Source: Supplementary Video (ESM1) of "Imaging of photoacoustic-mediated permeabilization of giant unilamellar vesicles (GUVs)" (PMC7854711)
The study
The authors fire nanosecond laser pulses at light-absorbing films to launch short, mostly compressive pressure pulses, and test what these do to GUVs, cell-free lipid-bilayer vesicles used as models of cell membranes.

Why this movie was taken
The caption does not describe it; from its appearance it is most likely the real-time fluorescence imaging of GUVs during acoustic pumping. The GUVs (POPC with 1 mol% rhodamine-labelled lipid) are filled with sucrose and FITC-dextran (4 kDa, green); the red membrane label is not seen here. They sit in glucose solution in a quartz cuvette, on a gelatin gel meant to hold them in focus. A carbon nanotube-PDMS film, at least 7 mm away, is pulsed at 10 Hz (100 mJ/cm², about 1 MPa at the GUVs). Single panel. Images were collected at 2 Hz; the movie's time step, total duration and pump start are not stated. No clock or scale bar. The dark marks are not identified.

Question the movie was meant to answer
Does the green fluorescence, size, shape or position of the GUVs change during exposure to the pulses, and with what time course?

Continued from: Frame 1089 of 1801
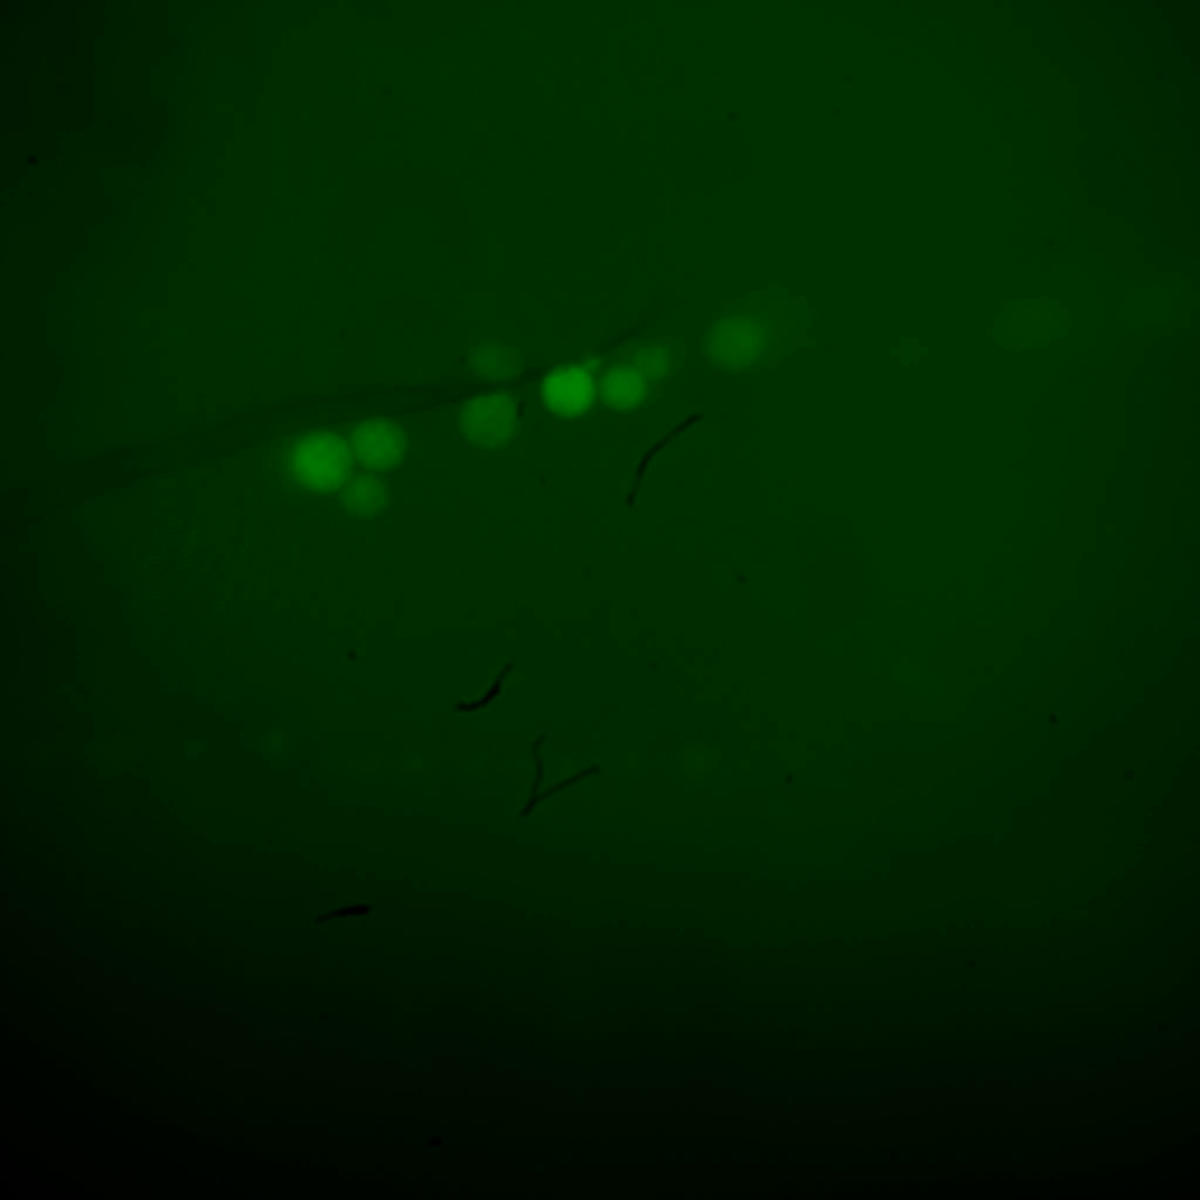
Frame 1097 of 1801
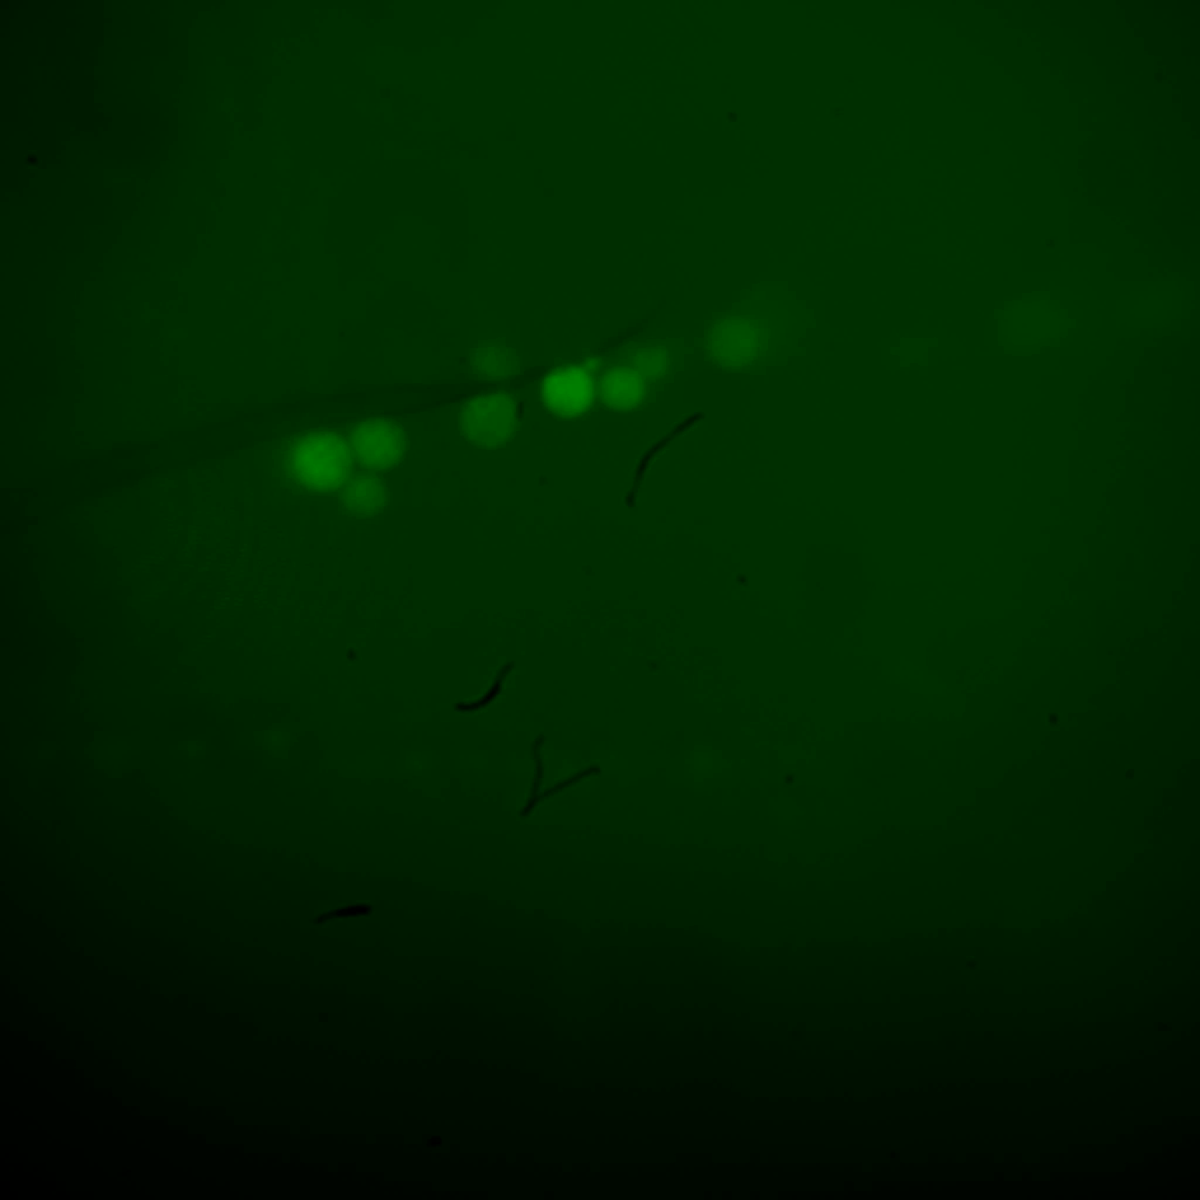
The vesicles do not visibly respond over these few frames. The trio, the lone vesicle, the bright one with its satellite and its small neighbour keep their positions, round outlines and dextran-filled lumens, so no bilayer has ruptured or opened widely enough to empty a compartment. The bright and small vesicles sit almost in contact but remain two separate discs, with no sign of merging or of dye passing between them.

The dim bodies past the far vesicle briefly weaken and then return with smoother, rounder outlines as the background is redrawn, so this is probably another compression refresh, not swelling or refilling. The patch behind the lone vesicle survives it but looks slightly more compact. At least one weakly loaded or out-of-focus vesicle is therefore probably there, but my reading of two overlapping bodies is less certain than I suggested.

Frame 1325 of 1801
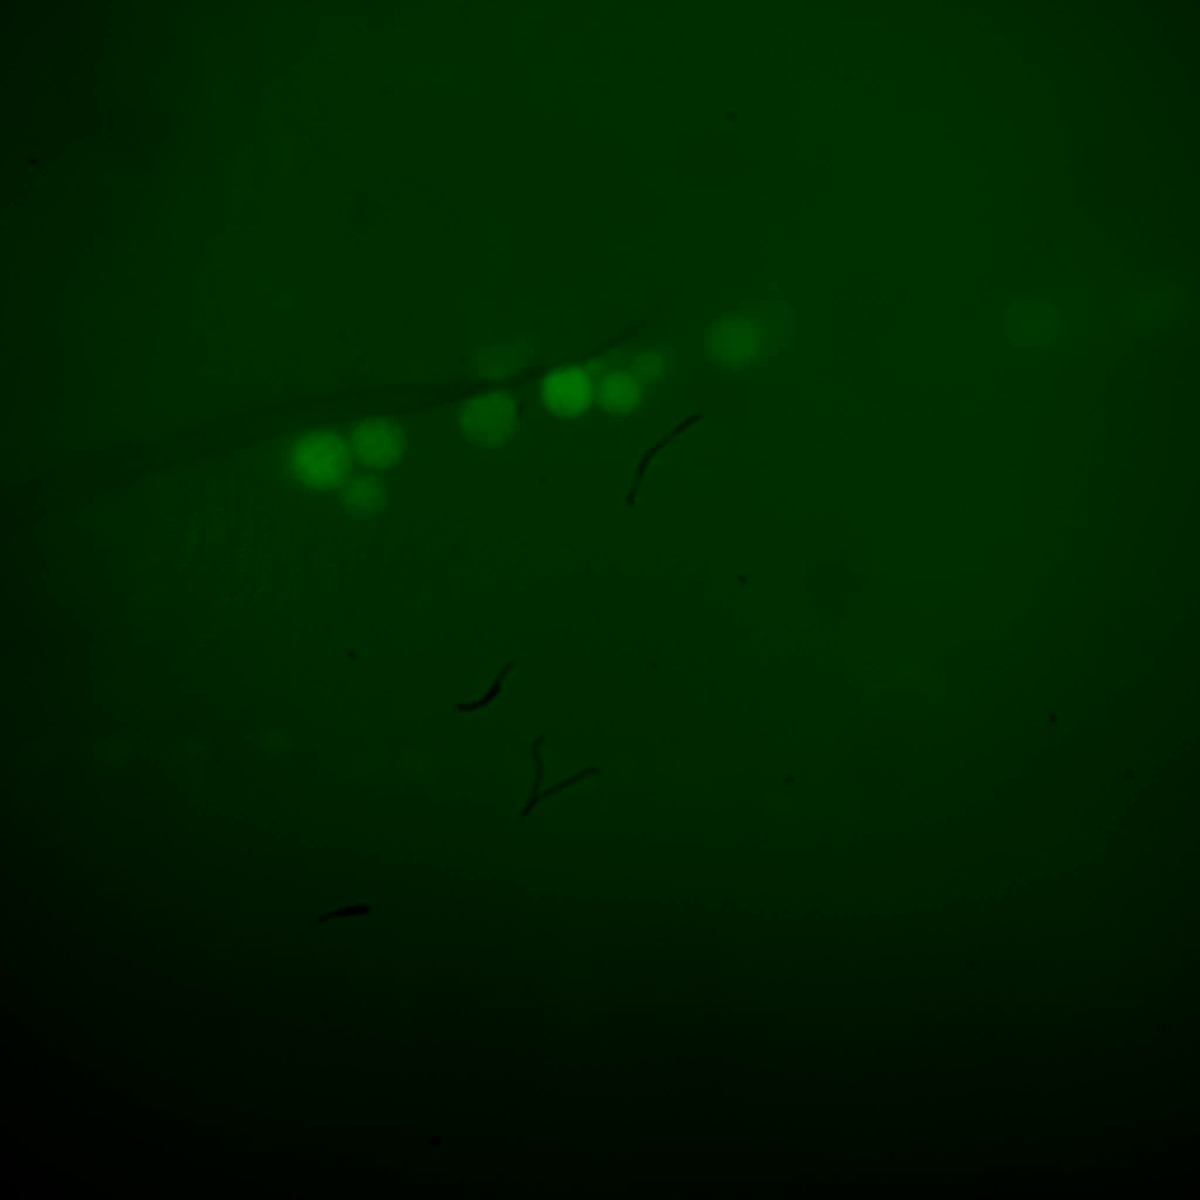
The in-focus vesicles still hold their dextran: each remains a round disc of similar size, with a shared, gradual loss of roughly 10-15% and no sudden drop. That keeps bleaching as the simplest explanation, with slow leakage still possible.

The small vesicle creeps less than a tenth of the bright one's diameter nearer and now appears to touch it, as the dim body behind it shifts the same way. They remain two discs of unequal brightness, so there is no sign that their lumens have joined; they probably just rest against each other. The satellite fades and sits closer to the gap between them, perhaps still swinging on its tether or leaving focus.

Behind the lone vesicle, the dim patch gradually weakens and stretches toward the bright one. This fits a faint vesicle drifting onward past another, which would argue against fusion, but defocus or compression smearing could also produce it. The lone vesicle and the trio stay put, so any flow remains weak or local.

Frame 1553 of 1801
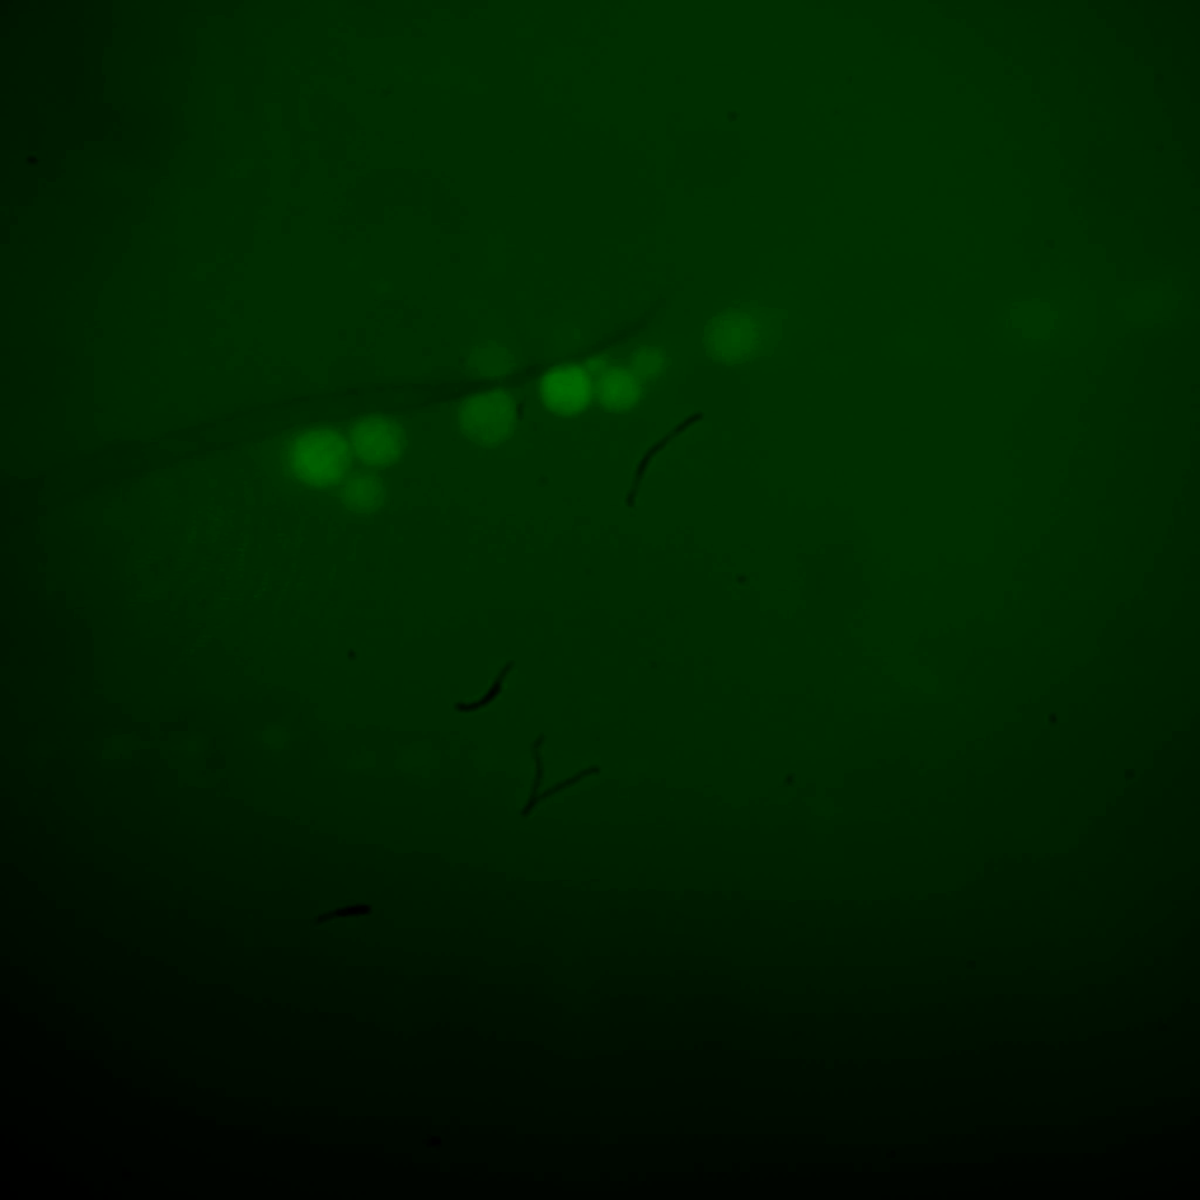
The two faint vesicles behind the lone one now separate, so they had only overlapped in projection or touched. The drifting one emerges from the shared patch and continues slowly past the bright vesicle's near edge, by about half of that vesicle's diameter once it can be told apart, growing dimmer. The other stays put as a round disc. This rules out the fusion I left open. The dimming probably reflects defocus, though leakage is possible.

The row itself shifts less than about a tenth of a diameter, across its length. The crease and the resting faint vesicles in the lower field shift by a similar amount the same way, so slight movement of the gel or the whole sample probably carries the resting vesicles, while flow moves the faint one separately.

The satellite is distinct again in the notch between the bright and small vesicles, so it had neither burst nor merged. Those two remain separate discs, and all in-focus lumens keep their size and dextran, with about a tenth more signal lost.

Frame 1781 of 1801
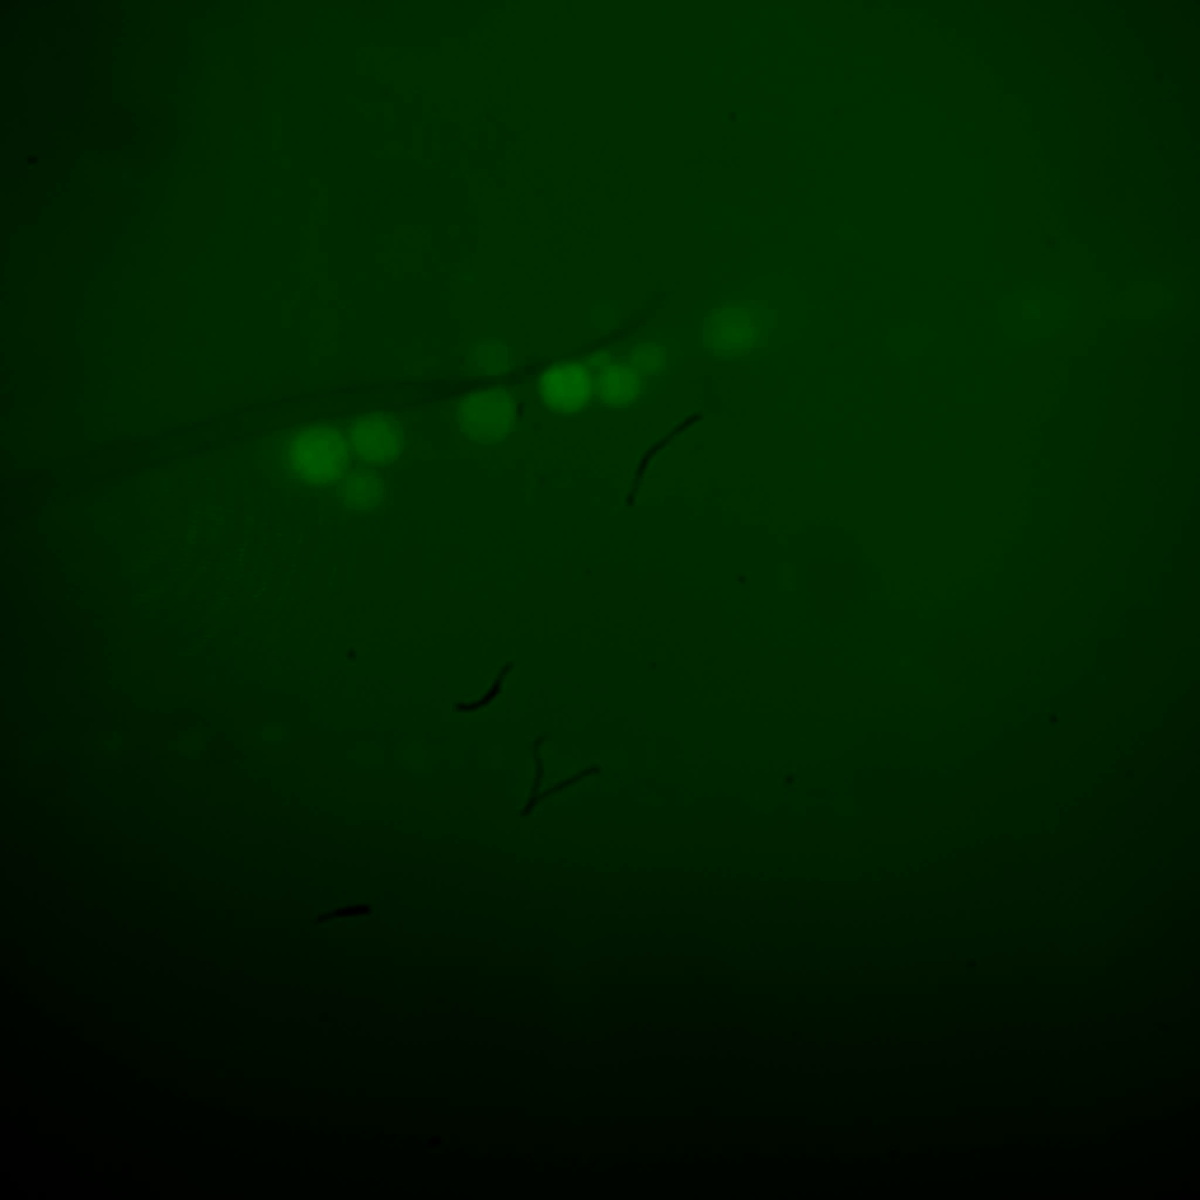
The vesicles near the end of the movie as closed compartments: every in-focus lumen stays round, similar in size and filled with dextran, with a further shared dimming of mostly 10-15%. Over the frames seen, no vesicle in the row bursts or empties abruptly, so the bilayers show no large breach. Slow leakage remains possible, and without the pump timing this cannot be tied to a known pulse dose.

The row creeps sideways, barely at the trio but by roughly a seventh of a diameter at the blurred far vesicle; the dim bodies beyond it shift as much or less. The crease and the resting faint vesicles in the lower field shift the same way. This shared motion suggests that the gel or the whole sample is slowly drifting, with some local deformation where the far vesicle moves more.

The faint drifting vesicle continues past the bright one by about half that vesicle's diameter, much farther than its neighbours, so it is probably free of the gel and carried by weak flow. The bright, small and satellite vesicles remain distinct, with no sign of fusion.

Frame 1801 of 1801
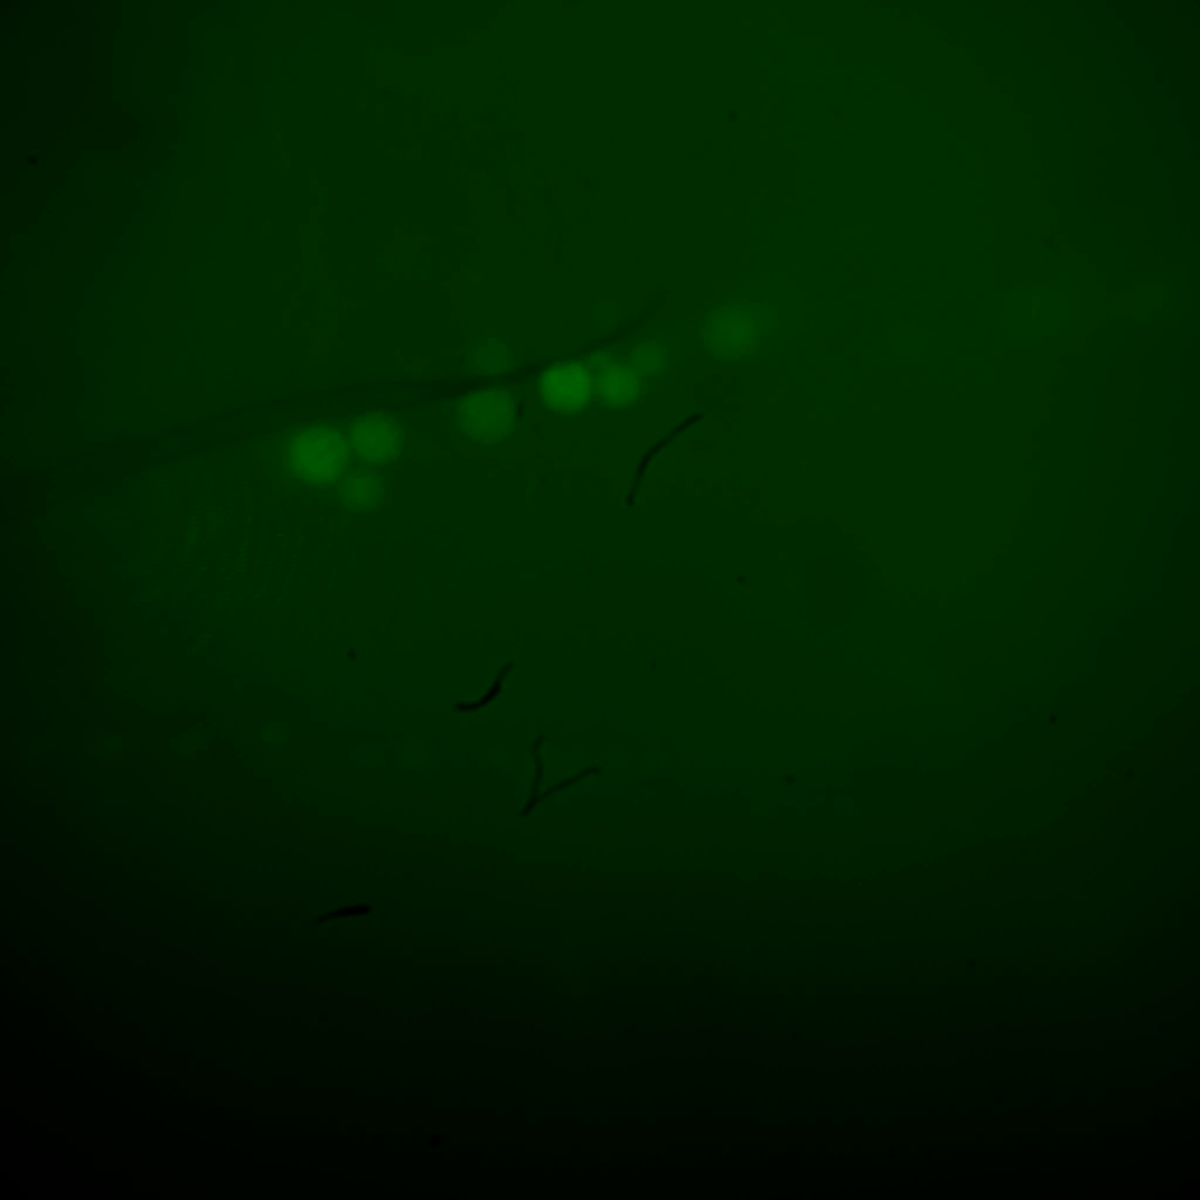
The vesicles do not visibly respond over these last frames. The trio, the lone vesicle, the bright one with its satellite and small neighbour, and the blurred far vesicle keep their positions, round outlines and dextran-filled lumens, and the drifting faint vesicle moves too little to register. The dim bodies beyond the row blur slightly as the background changes, which is probably compression rather than leakage.

Across the frames seen, the followed in-focus bilayers remain closed to the end, with no rupture, fusion or sudden emptying and no clear change in size. The largest change they share is dimming: each lumen has lost about two-thirds to three-quarters of its starting signal above background. Its smooth course most simply reflects FITC bleaching, though slow escape through small or short-lived pores would look similar. Movement is uneven between vesicles, so adhesion to a slowly shifting gel or sample and weak flow probably both contribute. Without the pump timing or an unpulsed control, neither the dimming nor the movement can be assigned to the pressure pulses.

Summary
Each GUV is a passive compartment: a POPC bilayer traps sucrose and FITC-dextran, and nothing can pump or actively repair. Dextran should therefore leave only through pores or rupture. Times are frame numbers, because the time step is not stated; if every 2 Hz image was kept, the movie lasts about 15 minutes. From frame 1 to 1801 the followed in-focus vesicles remain closed, round and similar in size. Their lumens dim gradually and together: most lose about 30-40% of their signal above background by frame 505 and all lose about two-thirds to three-quarters by the end, while the medium near them loses about a quarter. Between about frames 505 and 957 the bright vesicle creeps about two-thirds of a diameter toward the lone one, then nearly stalls; its small neighbour follows and appears to touch it by frame 1325. Faint, probably out-of-focus vesicles move much farther and mostly the opposite way along the row. One crosses the lower field and then rushes toward the row, accelerating, by about frame 760. From about frame 260 the row, the crease and resting lower-field vesicles also drift together, so the gel or whole sample slowly shifts.

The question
The movie answers this partly. Lumen fluorescence falls steadily and substantially (compare frames 1, 505, 957 and 1801), somewhat faster early than late, without a sudden step or a clear lasting acceleration that would mark a pump start. Size and round shape do not clearly change, and no rupture or fusion is seen. Position changes unevenly: the bright vesicle and its small neighbour move on their own, mainly between frames 505 and 1089, while the trio and lone vesicle mostly share the slow drift of the sample. This argues against a large membrane breach. It cannot separate FITC bleaching from slow leakage through small or short-lived pores, nor tie dimming or movement to the pulses, because pump start, an unpulsed control and the membrane label are missing.

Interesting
First, smaller vesicles do not dim faster. Two of the smaller in-focus ones lose about two-thirds of their signal, while the two brightest large ones lose about three-quarters. Leakage at equal permeability should empty small vesicles faster, since they have more membrane per volume, whereas bleaching should not depend on size. I moderately favour bleaching, although few vesicles, light from neighbours and focus limit the comparison. Background-corrected decay rates plotted against radius, with an unpulsed control and intermittent illumination, would test it.

Second, vesicles a diameter or two apart differ in mobility, while faint ones off the row stream past. The speeding-up body reaches about a fifth of a diameter per frame, far faster than any row vesicle. Probably adhesion to a slowly shifting gel holds some while flow carries others. The flow is fairly clear; whether it is convection or streaming is not. Beads in the gel and in the medium at several heights, with the pump on and off, would separate gel creep, convection and streaming.

Third, a tiny satellite stays with the bright vesicle but swings around it, which may mean a lipid tether left from vesicle formation. I have low to moderate confidence. Rhodamine confocal imaging would show a tether, and bleaching the satellite's dextran would reveal whether the lumens connect.

